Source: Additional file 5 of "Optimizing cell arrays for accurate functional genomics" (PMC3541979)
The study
The authors print spots of plasmid DNA on a chambered cover glass and seed cultured cells over them, so that cells take up DNA from the spots (reverse transfection). Plasmids for two fluorescent proteins, mCitrine and mCherry, are printed in alternating spots, about 1125 µm between centres, with fibronectin in the printed mixture. They test how faithfully expression follows the printed pattern.

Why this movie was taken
It follows live cells on a single spot during the early hours after seeding. The cells are A431D, seeded by the standard protocol without a washing step. The spot was printed with the mCitrine plasmid. Confocal laser scanning images are merged: transmitted light (grey), mCitrine (green) and mCherry (red). The blue printed clock gives hours:minutes after seeding, from 05:00 to 12:30. The caption gives one frame every 15 min, which fits the clock; the methods say every 30 min. No scale bar is given.

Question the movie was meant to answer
When does fluorescence of either protein become detectable, in which cells, and where are those cells before and after it appears?

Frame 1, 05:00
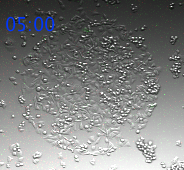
The A431D cells, a derivative of the human A431 epidermoid carcinoma line that lacks classical cadherins (PMC4227875), are settling on a disc of fibronectin mixed with mCitrine plasmid. In reverse transfection generally, integrins grip the fibronectin while cells take up DNA complexes from beneath them, mostly by endocytosis. Some plasmid must escape the endosome and reach the nucleus, then be transcribed and translated, and the protein must fold and mature its chromophore before it fluoresces. Signal therefore lags uptake by hours, and a cell can move in that interval. The experiment tests whether expression stays on the spot: mCitrine outside it would suggest that transfected cells or DNA had strayed, and mCherry here would point to material from a neighbouring spot.

At 5 h, adhesion is well ahead of expression. Cells crowd the disc, many flattened and elongated, and some lie along its rim, while most cells outside remain round, single or clumped. This contrast fits fibronectin promoting spreading, though the other printed components could contribute. Rounded cells also sit within the disc, probably poorly attached, dying or dividing.

A faint mCitrine patch near the spot's upper margin stands clearly above the scattered detector noise and is probably the earliest expression. A smaller signal just inside the right rim is weaker but also a candidate, while a speck on a rounded cell at the upper left edge is no stronger than the noise. Later frames must confirm all three. No cell shows convincing mCherry.

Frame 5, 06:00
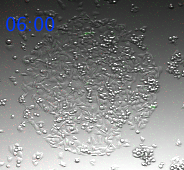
The first mCitrine-expressing cells are now credible, and they lie on the printed spot. The faint patch near the upper margin persists throughout the hour and is a narrow, elongated streak by 6 h, as expected if protein fills a spread cell or a few adjacent ones. The small signal just inside the right rim also persists and is stronger by 05:45. A third, very faint mCitrine speckle shows among rounded cells near the centre at 06:00 and needs confirmation. The speck on the upper-left rounded cell was gone by 05:15, so it was probably noise. Brightness fluctuates too much to give a rate of accumulation.

The two established signals stay close to where they began, so these cells were on the spot for at least this hour; their earlier paths are unknown. Most spread cells remain dark, perhaps because little plasmid has reached their nuclei or too little mature protein has accumulated. Cells shift and rearrange within the disc, yet its border holds, while most outside stay rounded or clumped, consistent with poor adhesion there. No cell shows convincing mCherry.

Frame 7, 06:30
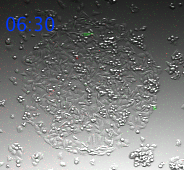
The two established mCitrine cells, or small groups of cells, are now probably accumulating mature protein faster than they lose it. The streak near the upper margin fills in to a more continuous, spindle-like shape by 06:30, and its total signal nearly doubles over the half hour, while the right-rim signal strengthens from 06:15. Continuing translation and chromophore maturation would explain this. The upper signal barely moves, while the right one becomes more compact and shifts slightly toward the rim, perhaps as its cell retracts or migrates. The faint central speckle recurs in place at 06:15 and 06:30, which favours a third expressing cell over noise. None leaves the spot.

The first mCherry candidate lies well inside the disc, below a small group of rounded cells: it is faint at 06:15 and clearer at 06:30. Farther left in the disc a more diffuse scatter rises over the same two frames and is about as strong in total. If real, mCherry here implies a transfected cell or DNA from another spot, but autofluorescent dying cells or debris could look similar, so both must persist.

Outside, the cells beyond the lower-right rim form a rounder clump while its footprint grows slightly, so the pile is rearranging without tightening. Because A431D cells lack classical cadherins (PMC4227875), other contacts or simple crowding on poorly adhesive glass must hold it together.

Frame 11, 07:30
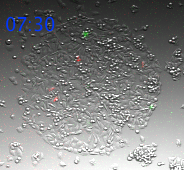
MCherry expression on this mCitrine spot is now credible: signal persists at four sites. The candidate below the rounded cells strengthens by 07:15, and the diffuse left scatter resolves into two separate signals, so it was probably early expression. A fourth, elongated signal emerges inside the right part of the disc from 06:45. Persistence and growth argue against debris, although autofluorescence is not excluded.

All four sites light up within the disc, and none is seen entering it. The foreign plasmid therefore probably arrived before its protein became visible, either inside cells that drifted over while loosely attached or as DNA released from a neighbouring spot. The movie cannot separate these routes. No cell shows convincing signal from both proteins.

mCitrine is now credible at three sites, because the central speckle has recurred among the same rounded cells in every frame since 06:00. A dim fourth patch is just emerging in the lower middle of the disc at 07:15 and 07:30. The upper mCitrine streak shortens into a compact, brighter patch, so its cell probably retracts or rounds up, concentrating the protein. The right-rim mCitrine signal shifts slightly inward.

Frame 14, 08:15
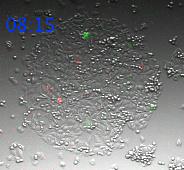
A fourth mCitrine site is now established in the lower middle of the disc. Just visible at 07:30, it strengthens steadily through 08:15. Its signal is broad and dim, as expected if newly made protein fills a flat, well-spread cell or a few neighbours. The weak central site among rounded cells brightens at 07:45 and then dims again without leaving its place; with a signal this small, movement of the cells through the focal plane could explain the swing. The upper mCitrine patch becomes denser while staying in place, consistent with continued accumulation.

The mCherry cells are more mobile. The brightest withdraws a tail and becomes a compact, round body by 08:15, moving slightly inward; it may be retracting its rear, entering mitosis or losing adhesion. The upper signal separates into two by 07:45 and both parts persist, perhaps as daughter cells or two adjacent cells parting. A single mCitrine pixel beside the left mCherry cell at 08:15 is probably noise, so co-expression remains unsupported.

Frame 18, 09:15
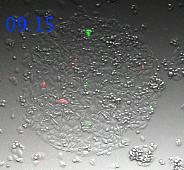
The central mCitrine site among rounded cells now strengthens in place by 09:00, so this cell, or small group, which has been faintly visible for three hours, is probably accumulating mature protein at last. The broad lower-middle site stays dim, perhaps because it makes less protein or spreads it through a larger area. Among rounded cells in the upper-right interior a very faint mCitrine signal recurs and remains a candidate.

The brightest mCherry cell re-elongates by 08:30 and stays extended as a single body. Its rounding was therefore transient, which argues against lasting detachment and gives no sign of a completed division; retraction and respreading during migration fit better. The left mCherry cell goes from diffuse to elongated by 09:00, then compact and brighter by 09:15. The upper pair also condenses at 09:15. Contraction would concentrate existing protein, so brightness alone does not prove faster synthesis.

The mCitrine pixel beside the left mCherry cell does not return, supporting noise. All convincing expression remains on the disc. The clump beyond its lower-right rim keeps its footprint, but flat cell margins now fringe its lower edge, so some of its cells are beginning to spread on glass outside the printed disc.

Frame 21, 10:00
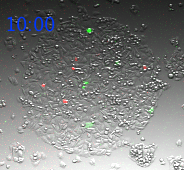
A fifth mCitrine site is now credible. It lies among rounded cells in the upper-right interior of the disc, where only a very faint signal had recurred before; it rises at 09:30 and persists at 09:45 and 10:00, so onset is staggered by hours between cells. Cells probably differ in when plasmid reaches the nucleus and how much arrives. The broad lower-middle site brightens without shrinking, which points to real protein accumulation rather than contraction.

The central mCitrine site resolves into two bodies by 10:00. It already looked two-part at 09:15, so adjacent transfected cells moving apart are as plausible as daughter cells.

Expressing cells keep changing shape. The upper mCitrine cell stretches until 09:45, then collapses into a bright, round body toward its rimward end, as in rear retraction or mitotic rounding. The left mCherry cell spreads and dims at 09:30, then rounds and brightens, supporting the earlier caution that shape alters brightness. The right mCherry cell also condenses. All remain on the disc, with no convincing co-expression.

At the right rim, dark cells from a rounded cluster now push outward as a pointed protrusion past the disc's border, so the edge of the spot is no longer a firm limit to spreading.

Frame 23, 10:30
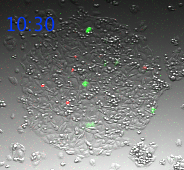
The central mCitrine site pulls back together. Its two bodies touch by 10:15 and form one brighter patch by 10:30, so the reading of two cells moving apart is now weaker. A single cell with two lobes, or two neighbours that regained contact, fits better than completed division. The patch's total signal rises by about a third between 10:15 and 10:30 without its lit area shrinking, so contraction alone does not explain the brightening; protein accumulation, or more of the cell lying in focus, could.

The upper mCitrine cell flattens at 10:15 and is elongated by 10:30. It stays intensely bright while re-extending, consistent with a growing protein store, and gives no clear sign of division. The broad lower-middle site holds its place and brightens slightly.

A faint, thin mCherry signal in the upper-central interior, first visible at 09:45, persists in all three frames, making it a probable late-onset site. A mCitrine speckle among rounded cells left of the upper-right site appears only at 10:30 and needs confirmation. The upper mCherry pair keeps separating, probably through migration. All convincing expression remains on the disc, without co-expression.

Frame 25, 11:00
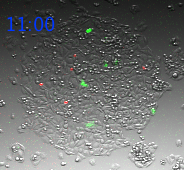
A sixth mCitrine site is now credible: the speckle among rounded cells left of the upper-right site persists at 10:45 and brightens by 11:00, so another cell, probably slow to get plasmid into its nucleus or to build up mature protein, has begun to express. A weaker mCitrine speck in the rounded cluster nearer the upper rim, which has recurred faintly since about 09:00, is brightest at 11:00 and remains a candidate.

The central mCitrine site loosens again into an elongated, lobed shape, so its rounded form at 10:30 was transient. A cell repeatedly extending and retracting, or two neighbours in contact, fits better than division. The upper mCitrine cell stays bright and changes shape only slightly, and the lower-middle and right-rim sites hold their places.

The established mCherry cells all shift slightly in roughly the same direction, by much less than a cell length, while the transmitted image holds still. Slow migration is possible, but so small a shared shift could also be an offset between channels. The thin upper-central mCherry signal is absent at 10:45 and 11:00, so it is now only a candidate. Another faint mCherry signal appears at 11:00 among rounded cells left of the upper pair. Convincing expression still lies on the disc, without co-expression.

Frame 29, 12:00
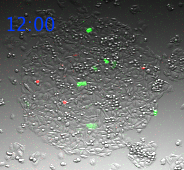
A seventh mCitrine site is now credible. Another cell or small group, among rounded cells between the central and sixth sites, begins to glow faintly at 11:15 and strengthens through 12:00. The sixth site roughly doubles its total signal over the hour while staying nearly in place and without shrinking, so mature protein is probably accumulating. A thin mCitrine streak above the lower-middle site recurs from 11:15, and a speckle inside the left rim is faint at 11:45 and clearer at 12:00; both need confirmation. The speck nearer the upper rim persists only weakly.

The upper mCherry pair fades. One member stretches into a thin streak and the other is barely detectable by 12:00. Spreading or leaving the focal plane could dilute their signal, and death with protein leakage is possible. Other mCherry cells stay bright, so general bleaching is unlikely. The left mCherry cell creeps outward and rounds up. The faint mCherry signal among rounded cells left of the pair recurs in every frame, so it is a probable late-onset site, although autofluorescence from a dying cell is not excluded. The thin upper-central candidate flickers back at 11:15 and 11:45.

The central mCitrine patch stretches into a two-lobed bar without separating, giving no evidence of division. The right-rim cell stays at the border. Convincing expression stays on the disc, without co-expression.

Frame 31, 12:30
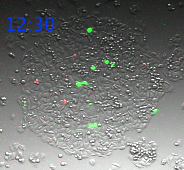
By 12:30 more cells have crossed the detection threshold, bringing clear mCitrine sites to nine. The streak above the lower-middle site condenses and brightens, while the left-rim speckle persists, strengthens and shifts toward the border. The seventh site brightens sharply by 12:15 without shrinking and stays bright, probably through continued accumulation, whereas the fifth condenses at 12:30 with little change in total signal. Two weaker mCitrine signals, in the rounded cluster nearer the upper rim and beside the lower-middle site, also recur and may be further slow expressers.

The upper mCherry streak gathers into a bright body by 12:15, with a thin process apparently trailing behind it. This argues against death for that cell: it had probably spread thin or left focus. A weak mCherry signal lies near its former partner's position, but whether it is the same cell is unclear. The late mCherry signal left of the pair peaks at 12:15 and nearly vanishes at 12:30, and the right mCherry cell thins and dims. The central mCitrine patch narrows to a bridge between two lobes, so division or two touching cells remain possible.

All convincing expression appeared and stayed on the disc, without co-expression. The foreign mCherry plasmid thus probably arrived before its protein became visible, by an unresolved route.

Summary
Reverse transfection relies on fibronectin holding cells over printed plasmid. Cells take up the DNA, and fluorescence follows only after nuclear entry, transcription, translation and chromophore maturation. At 05:00 the A431D cells already crowd and spread on the disc, while most outside stay round or clumped. The disc then fills into a more continuous layer, and from about 09:15 some cells at its edge and in outside clumps also begin to spread on glass. Two faint mCitrine sites present at 05:00 become credible by 06:00. A third, near the centre, is faintly visible from 06:00, a fourth in the lower middle by 07:30, and others follow, making nine clear sites by 12:30, with two weaker ones besides. This staggered onset probably reflects differences in plasmid delivery and protein accumulation. mCherry, which was not printed here, appears at four sites between 06:15 and 07:30, and one then resolves into two; only weak, intermittent mCherry appears later. Expressing cells extend, contract and round, so brightness reflects shape as well as synthesis. Some sites intensify without shrinking, notably the lower-middle, sixth and seventh mCitrine sites, supporting real accumulation. Most cells remain dark, and no convincing expression appears outside the spot.

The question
The movie answers this partly. mCitrine is already detectable at 05:00, so its onset may precede recording, and it is credible by 06:00. mCherry is first a candidate at 06:15, clearer at 06:30 and credible at several sites by 07:30. Expression occurs in a small minority of cells, all on the disc, and they remain there through 12:30; the frames at 07:30, 09:15, 11:00 and 12:30 show this. No glowing cell is seen entering. The bright transmitted image below the disc could hide dim expression there. Positions before onset are less certain, because dark cells cannot be followed individually in the crowd, and nothing before 05:00 was filmed. The mCherry plasmid's route, by drifting cells or released DNA, stays unresolved.

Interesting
1. Strong mCherry sites all appear between 06:15 and 07:30, while strong mCitrine sites keep accruing. Later mCherry is limited to a faint site on and off from 09:45 and another from 11:00 that fades by 12:30. Foreign DNA or cells may have arrived mainly in one early pulse, whereas printed plasmid stayed available. Confidence is low, given few sites and the weak late ones. Swapping the plasmids, labelling the DNA and washing at different times would test this.

2. No cell convincingly expresses both proteins. This could favour arrival of already transfected cells, but with so few expressing cells, chance alone predicts little overlap. In the study's later recordings of other cell lines, from 24 h, some cells appear to carry both signals. Confidence in any exclusion is low. Many spots, scored by flow cytometry or high-resolution imaging and compared with a co-printed control, would test it.

3. Cells at the right rim extend a pointed protrusion beyond the original border from about 09:30, reaching roughly a tenth of the disc's diameter by 12:30. The clump beyond the lower-right rim also grows a flat fringe from about 09:15, so spreading off the spot is not confined to cells that started on it. Both may be depositing their own matrix or using serum proteins, which could later carry expression off the spot. Confidence is high for the spreading, low for the cause. Fibronectin staining, integrin blocking and longer tracking would test it.

